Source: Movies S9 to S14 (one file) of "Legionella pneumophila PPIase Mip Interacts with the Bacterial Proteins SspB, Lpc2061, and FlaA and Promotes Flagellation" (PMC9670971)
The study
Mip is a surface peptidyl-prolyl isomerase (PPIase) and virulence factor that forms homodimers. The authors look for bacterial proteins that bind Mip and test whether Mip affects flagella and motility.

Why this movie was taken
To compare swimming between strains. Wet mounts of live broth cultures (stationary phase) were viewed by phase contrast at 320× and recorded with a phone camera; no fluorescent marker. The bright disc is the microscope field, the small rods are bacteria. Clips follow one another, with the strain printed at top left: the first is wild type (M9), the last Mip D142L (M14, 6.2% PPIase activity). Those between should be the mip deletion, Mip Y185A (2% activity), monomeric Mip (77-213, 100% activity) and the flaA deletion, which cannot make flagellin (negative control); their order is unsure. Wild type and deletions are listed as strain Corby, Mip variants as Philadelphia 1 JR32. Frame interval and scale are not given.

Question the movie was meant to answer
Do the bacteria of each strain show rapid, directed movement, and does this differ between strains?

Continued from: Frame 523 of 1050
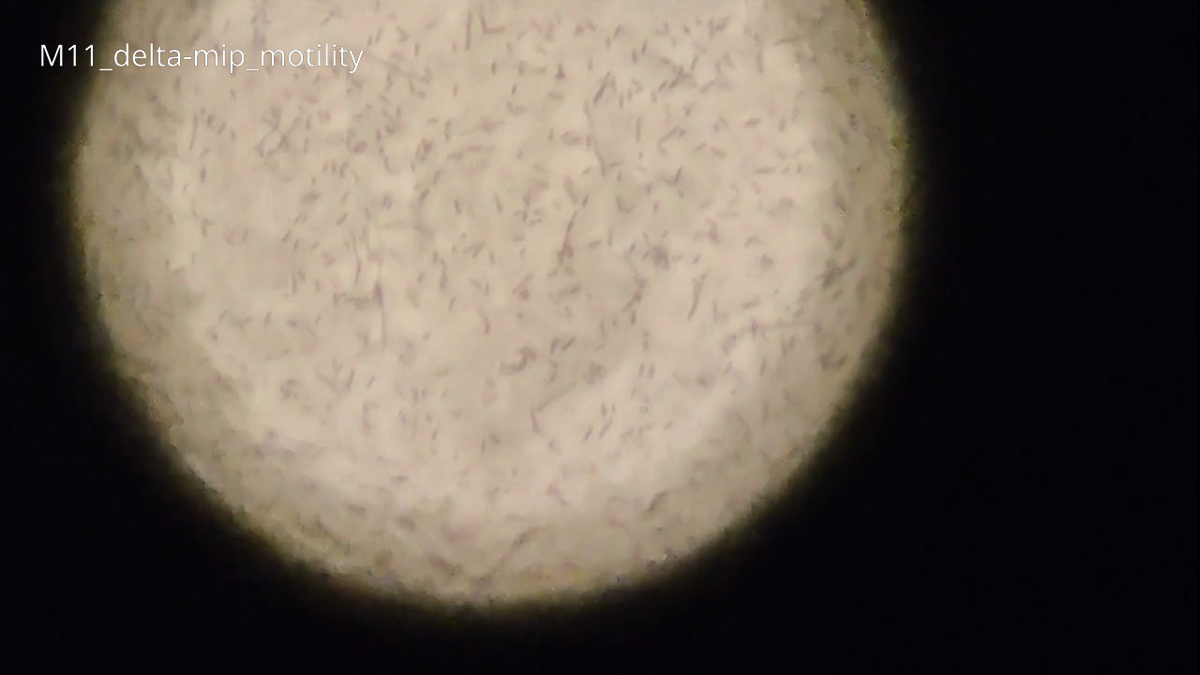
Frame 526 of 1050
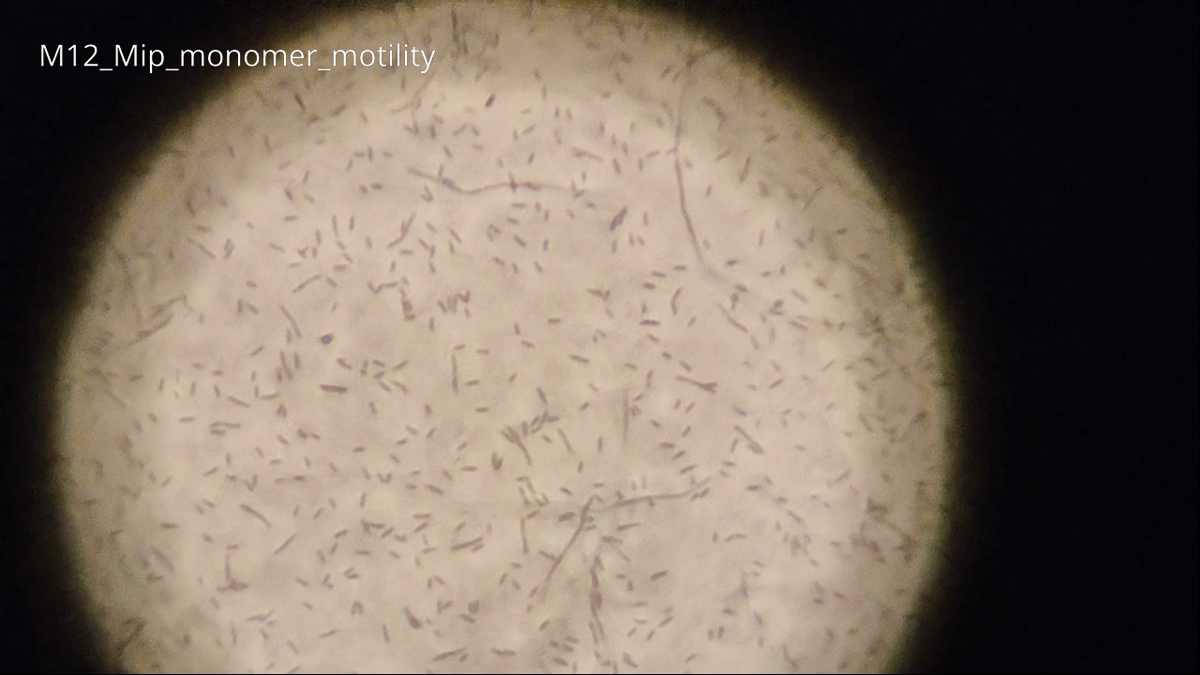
The mip-deletion clip has ended, and the cells are now those making monomeric Mip (77-213). This variant lacks the N-terminal part that pairs two subunits but keeps full PPIase activity, so it separates the two functions the deletion removes together. If catalysis alone supports motility, these cells should swim; if a partner must be held between paired subunits, they should fail like the deletion.

The opening frames show no directed run. Short rods, a fork-ended cell and the rods lined up along the central filament keep their places and angles, but that is far too brief to decide. Most cells lie sharp in one layer, so some have probably settled, as suspected for both deletions.

Long filaments occur again among mostly short rods, supporting incomplete division unrelated to flagellin. This variant is also listed in JR32, whereas the wild type and deletions are Corby, so any difference could partly reflect strain background.

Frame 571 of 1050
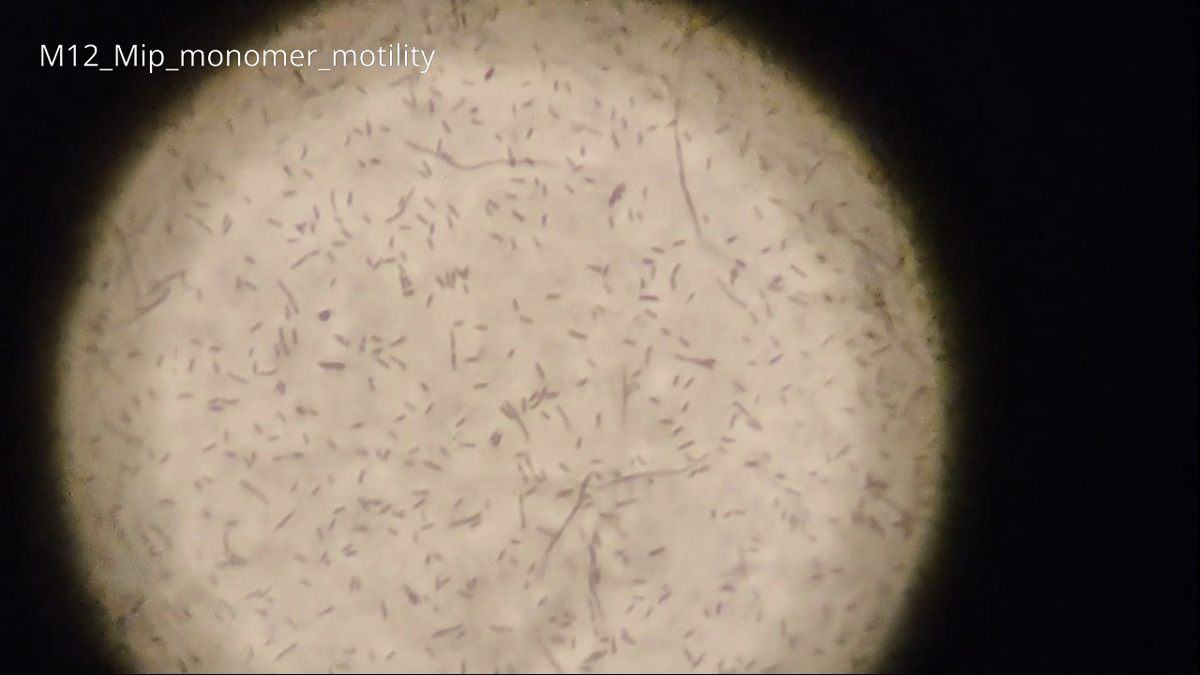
The cells making monomeric Mip show no directed swimming over this longer stretch. Loose single rods, such as the parallel group beside the dark dot and the thick short rod below it, keep their spacing and angles at every sampled moment, as do the rods along the filaments. The whole population slips slightly together, which is movement of the slide or camera, and only the last moment is softer in focus.

These cells therefore look like the two deletions rather than the reshuffling wild type. If the stillness is a true defect, full PPIase activity alone is not enough for swimming, and pairing of two subunits, perhaps to hold a flagellar partner between them, would matter. Removing the N-terminal part could also alter Mip's placement or abundance at the surface.

Rods free in fluid should at least jiggle, and these hardly do, so many are probably stuck to the glass. That, and the JR32 background, leaves the cause open.

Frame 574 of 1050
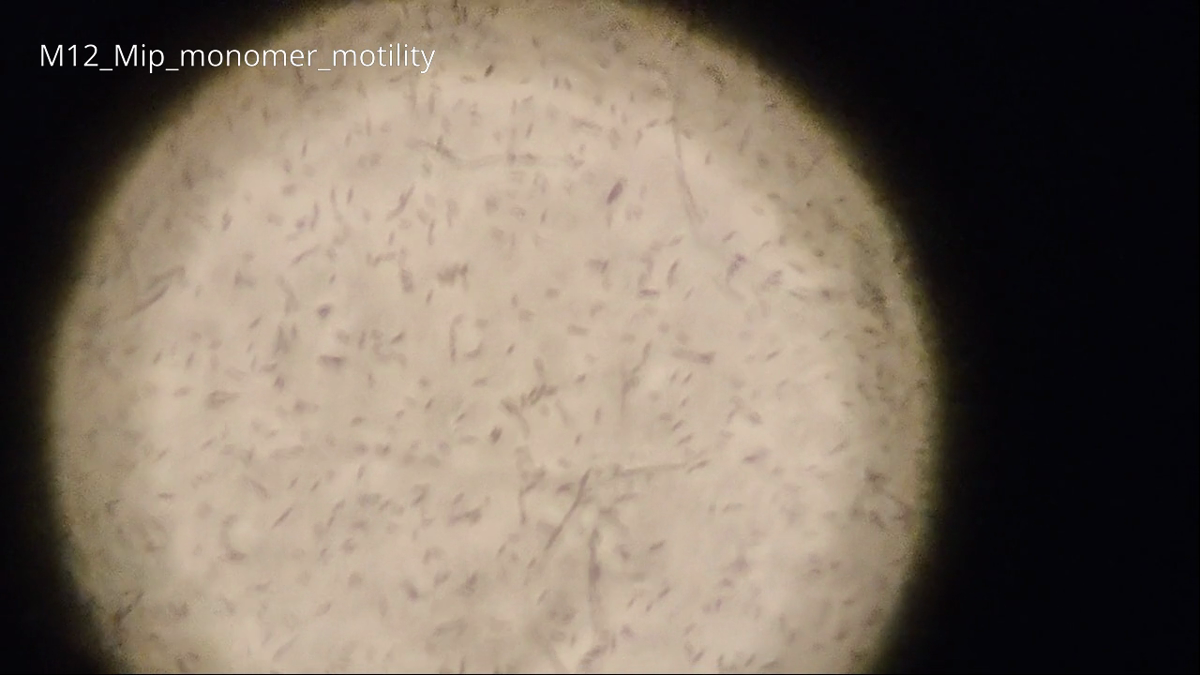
The monomeric-Mip cells still show no directed swimming: the parallel rods beside the dark dot, the fork-ended cell and the rods along the crossing filaments keep the same places and angles relative to one another. The disc's edge slides slightly past them, so that shift belongs to the optics or phone.

Many rods and parts of the long filaments fade together as the picture softens. A filament cannot leave in so short a time, so this is probably a focus change and the faded rods cannot be counted as swimmers. Some cells, such as the thick dark one near the upper filament, stay more distinct than others, which may mean that they lie at slightly different depths, as in the mip deletion.

So brief an interval adds little to the question of whether Mip's dimer form matters for flagellar function. Attachment to glass could still hide working motors.

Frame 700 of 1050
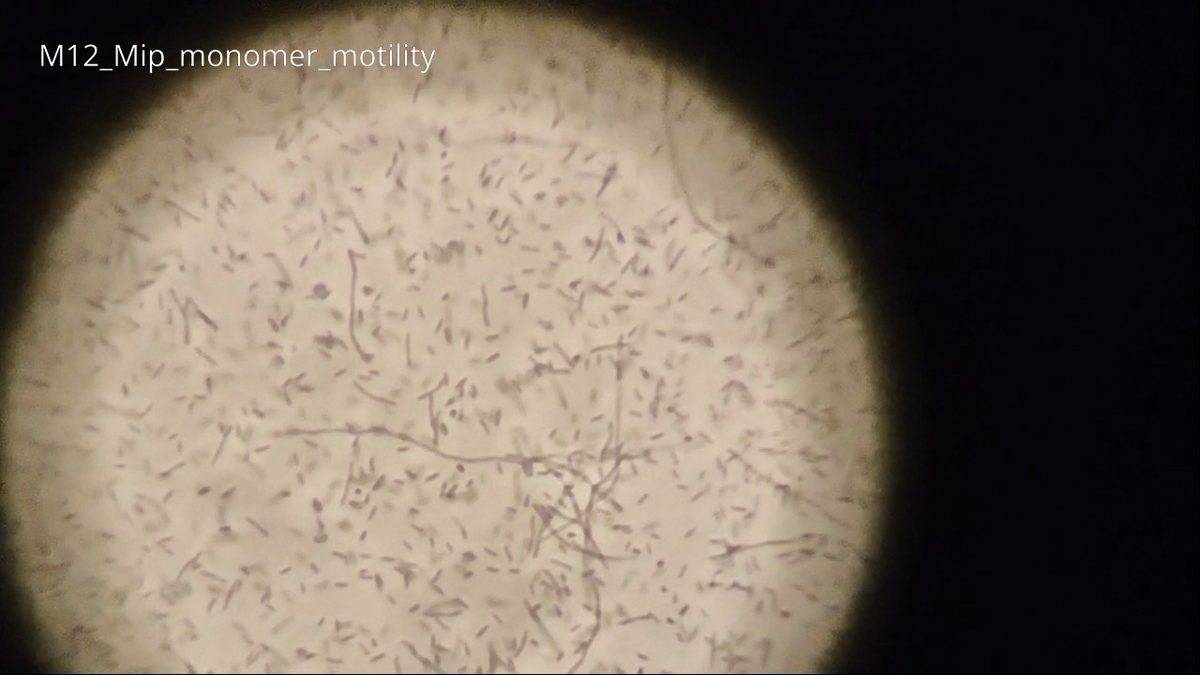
The cells making monomeric Mip still show no directed swimming, now at a second depth. Early in the interval many more rods and a tangle of long filaments sharpen together, and filaments cannot arrive and cross that fast, so this is a change of focus rather than swimming or growth. From then on, the ladder-like group of rods near the upper filament, the tangle and the short rods around it keep their arrangement at five sampled moments.

The long filament near the edge sharpens first along its upper part and then down to its lower end, so it probably slants through the depth. As in the mip deletion, filaments and rods may form a thin film near the glass. That could hold cells with working flagella still, so the stillness fits a need for Mip's dimer form without proving it. A few swimmers could also go unmatched among so many rods.

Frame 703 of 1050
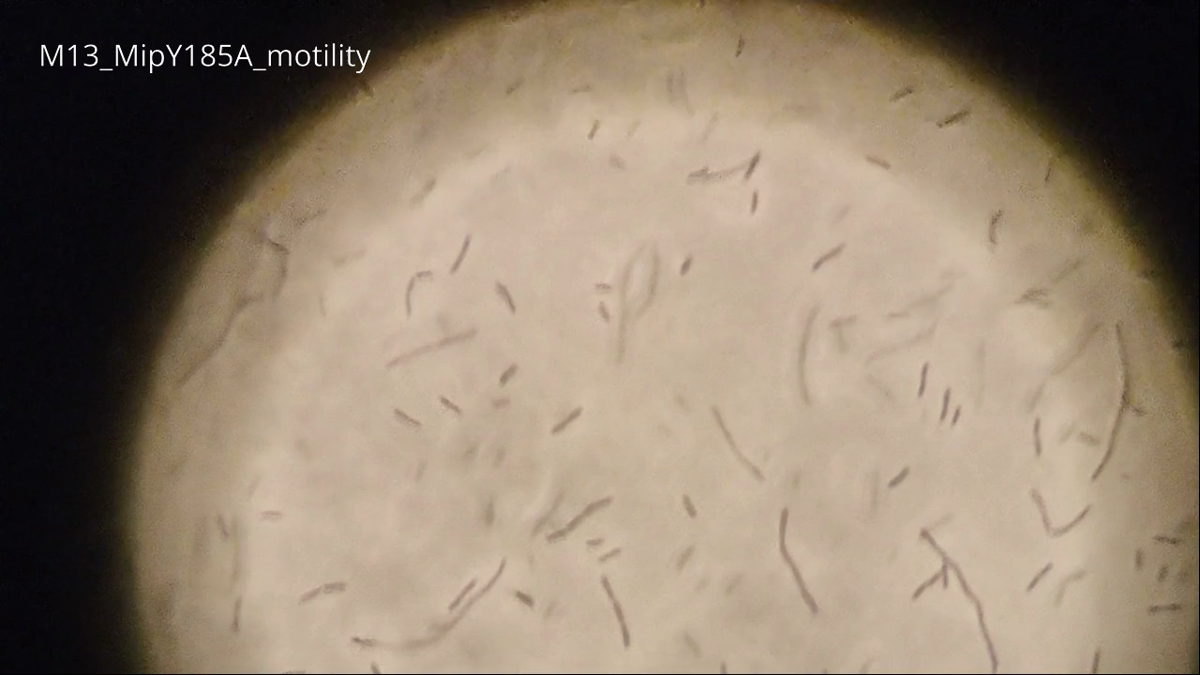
The clip of monomeric Mip has ended, and the cells are now those making Mip Y185A. From other work, this tyrosine lies in the FK506-binding pocket of the PPIase domain, and its replacement leaves about 2% activity in the purified protein (PMC10017501), while the N-terminal part that pairs the subunits is untouched and the dimer probably forms. This is the converse of the monomer: if catalysis is needed for flagellar function, these cells should fail to swim, and if a paired Mip only has to hold a partner, they may swim. Both variants are listed in JR32, so they compare more fairly with each other than with the Corby strains.

One frame cannot show swimming. The illuminated disc is about 1.2 times as wide as in the monomer clip, so greater magnification explains part of the larger look of the cells. It does not explain their sparseness: at equal magnification they are still three to four times sparser than the monomer cells just before, so this culture is thinner or fewer of its cells lie in focus. Sharp cells lie among hazy ones, so the population spans several depths, and some cells may be suspended. Wider spacing should make single rods easier to follow.

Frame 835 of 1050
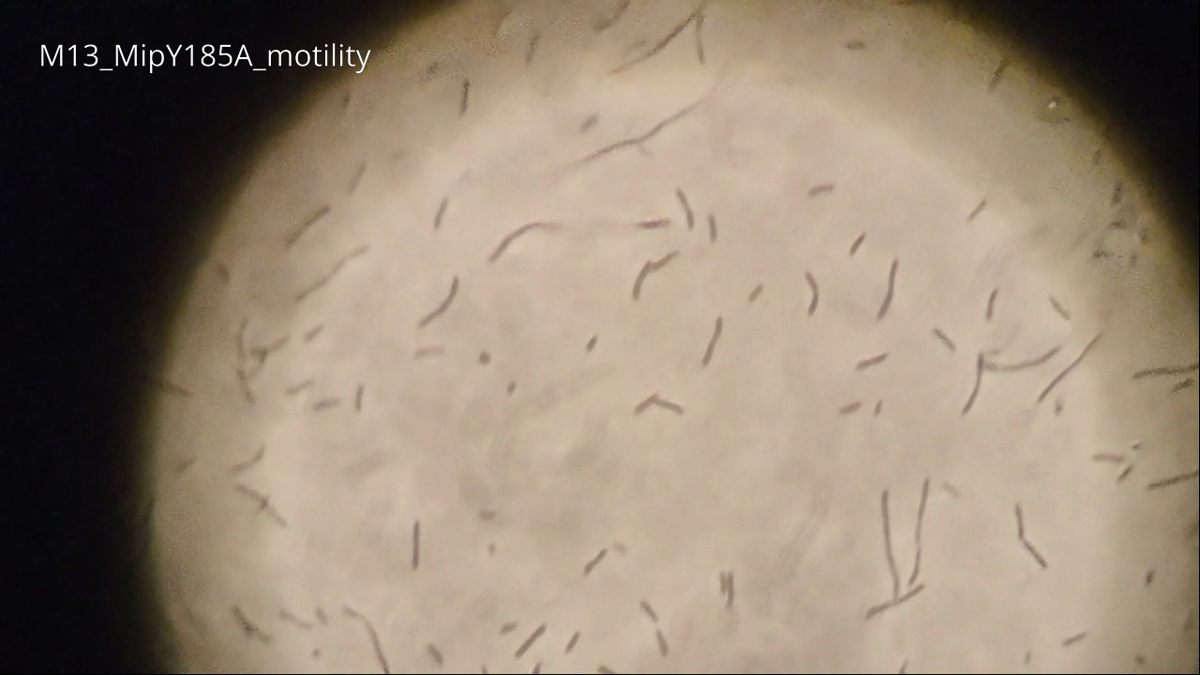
The cells making Mip Y185A show no directed swimming at any depth or place viewed here. First, the loop-shaped and arched filaments sharpen in place while other filaments fade along with nearby rods, so this is refocusing, and that pattern then holds. Midway the whole population slides sideways together and smears, which is movement of the slide. The view next passes through a stretch in which no cell at all is sharp, and then settles on a different set of cells, either a second layer or another part of the same one. There the peaked cell, the paired long filaments touching a third and the single rods around them hold their arrangement to the end. The spread in depth therefore does not mean that these cells move freely; they lie in thin, still layers, and no loose cells are caught where the layer is out of focus.

If the stillness is a true defect, an intact dimer with about 2% activity is not enough for flagellar function, just as full activity without the dimer was not; perhaps a partner must be both held and isomerised. But no JR32 wild type serves as control, and attachment to glass could still hide working motors.

One long cell resolves into a chain of short segments, so some filaments may be divided but unseparated cells.

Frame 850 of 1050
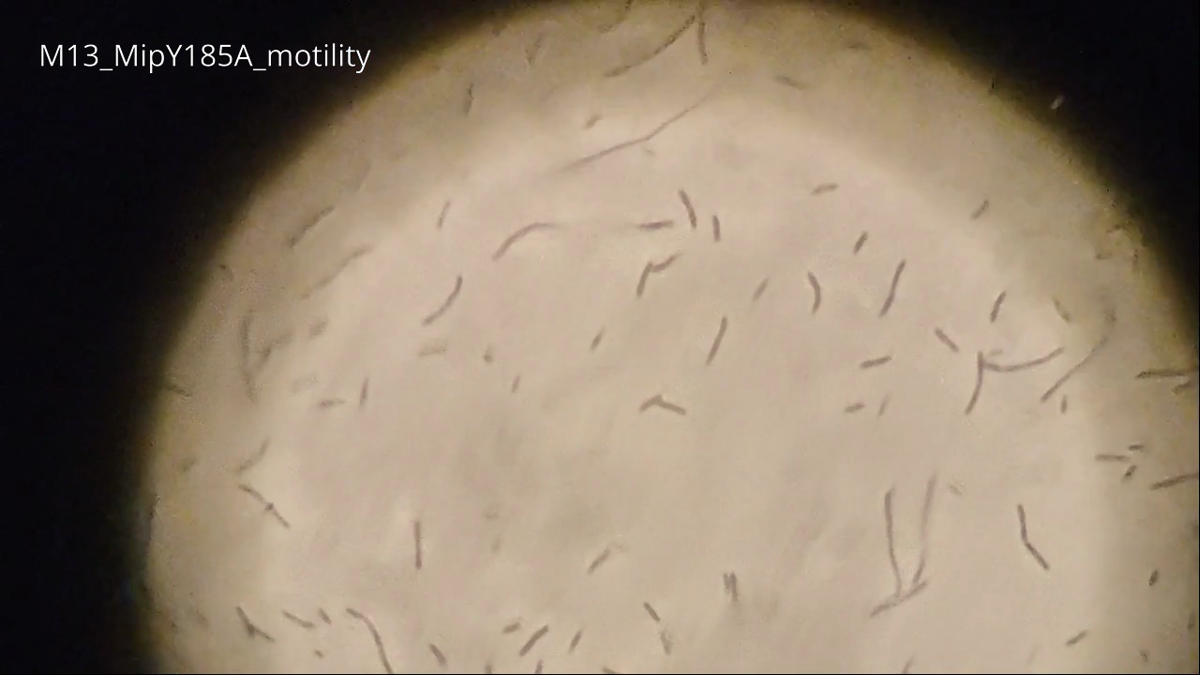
The Mip Y185A cells still show no directed swimming, and this stretch is sampled closely enough to follow many single rods through every moment. The peaked cell, the curved filament with the rods at its end and the isolated short rods around them keep their spacing and angles, without the turning that rods free in fluid should show. Cells at the right-hand rim vanish and partly return only as the disc's edge slides across them.

The paired long filaments and the dot-like cells soften in place, probably through refocusing. One hazy rod near the upper rim has no clear earlier match; it could be a drifting or swimming cell, but that same softening could also reveal it.

So most of these cells are probably held near the glass, and the stillness cannot tell whether low PPIase activity leaves them without working flagella.

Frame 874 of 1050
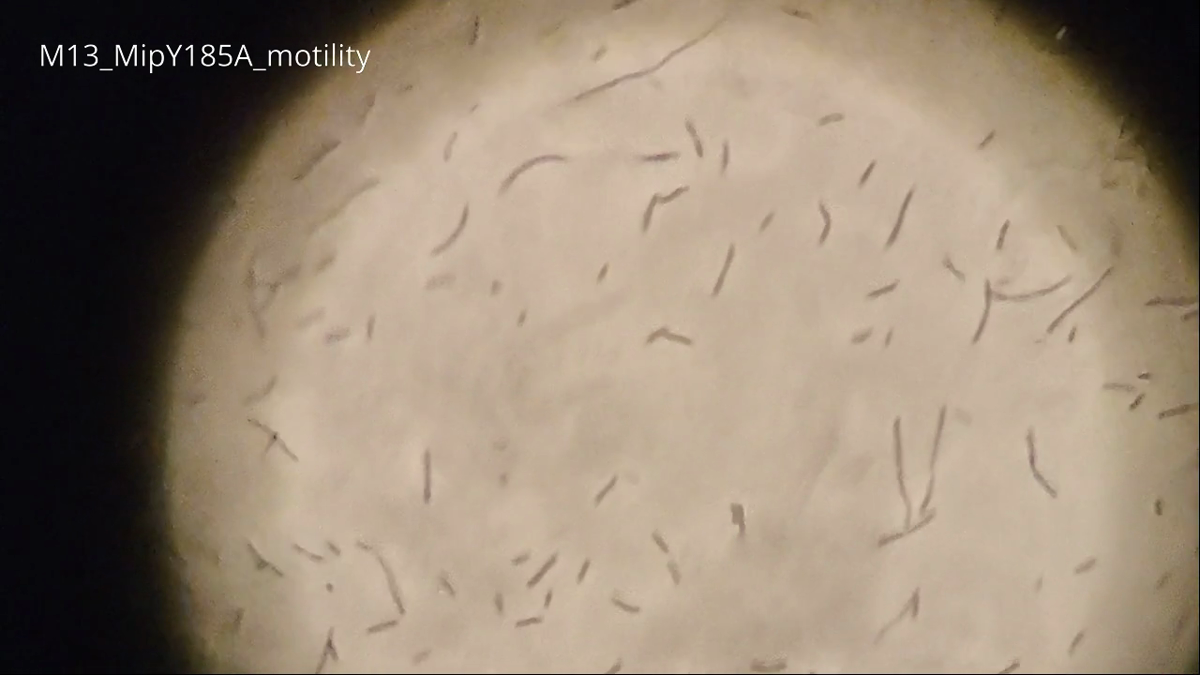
The Mip Y185A cells still show no directed swimming. The peaked cell, the paired filaments and the single rods around them keep their spacing and angles throughout. At the end they all shift together, but the illuminated disc shifts with them, so the phone probably moved; the rods that appear along the lower edge were brought into view and did not swim in. The hazy rods near the upper rim share this shift without leaving their neighbours, so the one I left open as a possible swimmer is probably another still cell.

The rods do not visibly pivot either. In other bacteria, a cell stuck by its flagellum spins its body when the motor works. No pivoting here suggests that the cell bodies themselves adhere, or that flagella are absent or not turning. The first would hide a working motor, so the cost of low PPIase activity to flagellar function remains unsettled.

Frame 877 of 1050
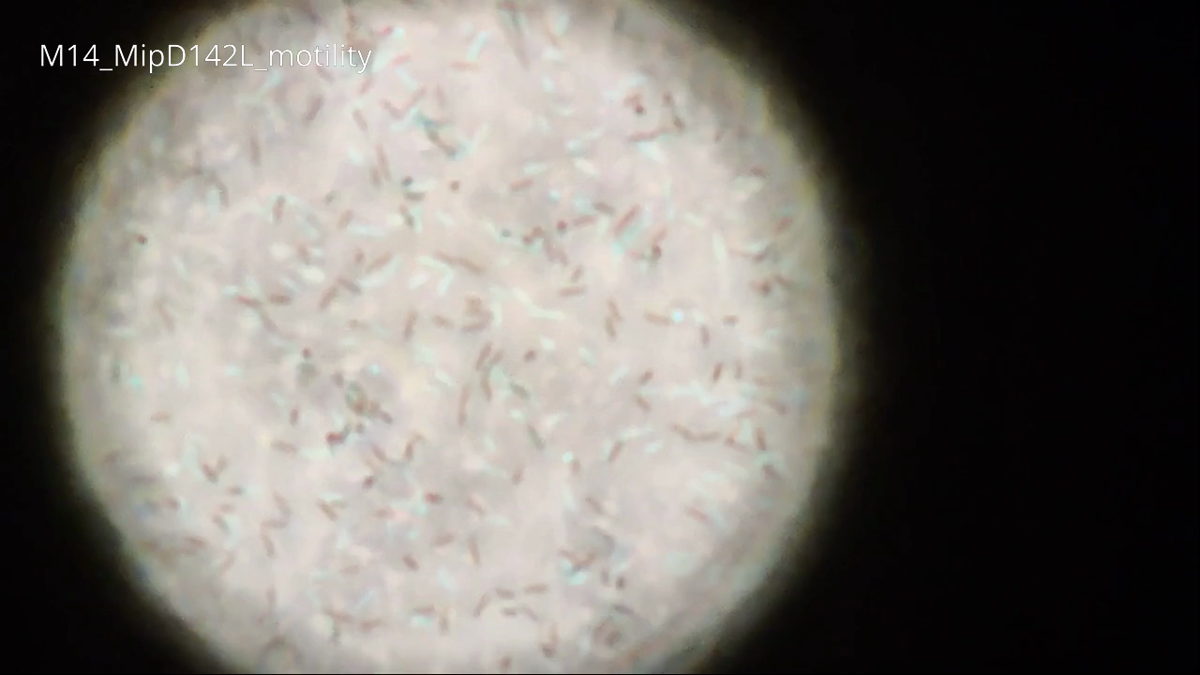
The cells making Mip Y185A end their clip without swimming, shifting only together, and the cells now are those making Mip D142L. From other work, this aspartate lies in the PPIase active site; the variant keeps about 6% activity, and its dimer is probably intact, since the pairing part is unchanged. It therefore repeats the Y185A test with a different residue. If these cells swim, low catalysis alone would not explain the Y185A stillness, and they would show that JR32 cells can swim under these conditions, the control so far missing.

The two opening frames show nearly the same pattern of rods, too brief an interval to judge swimming. The cells are dense, mostly short rods with dot-like ones and no obvious long filaments. Bright rod shapes among the dark ones are probably cells out of focus, so the population may span several depths, as in wild type. Y185A showed that such depth need not mean free movement.

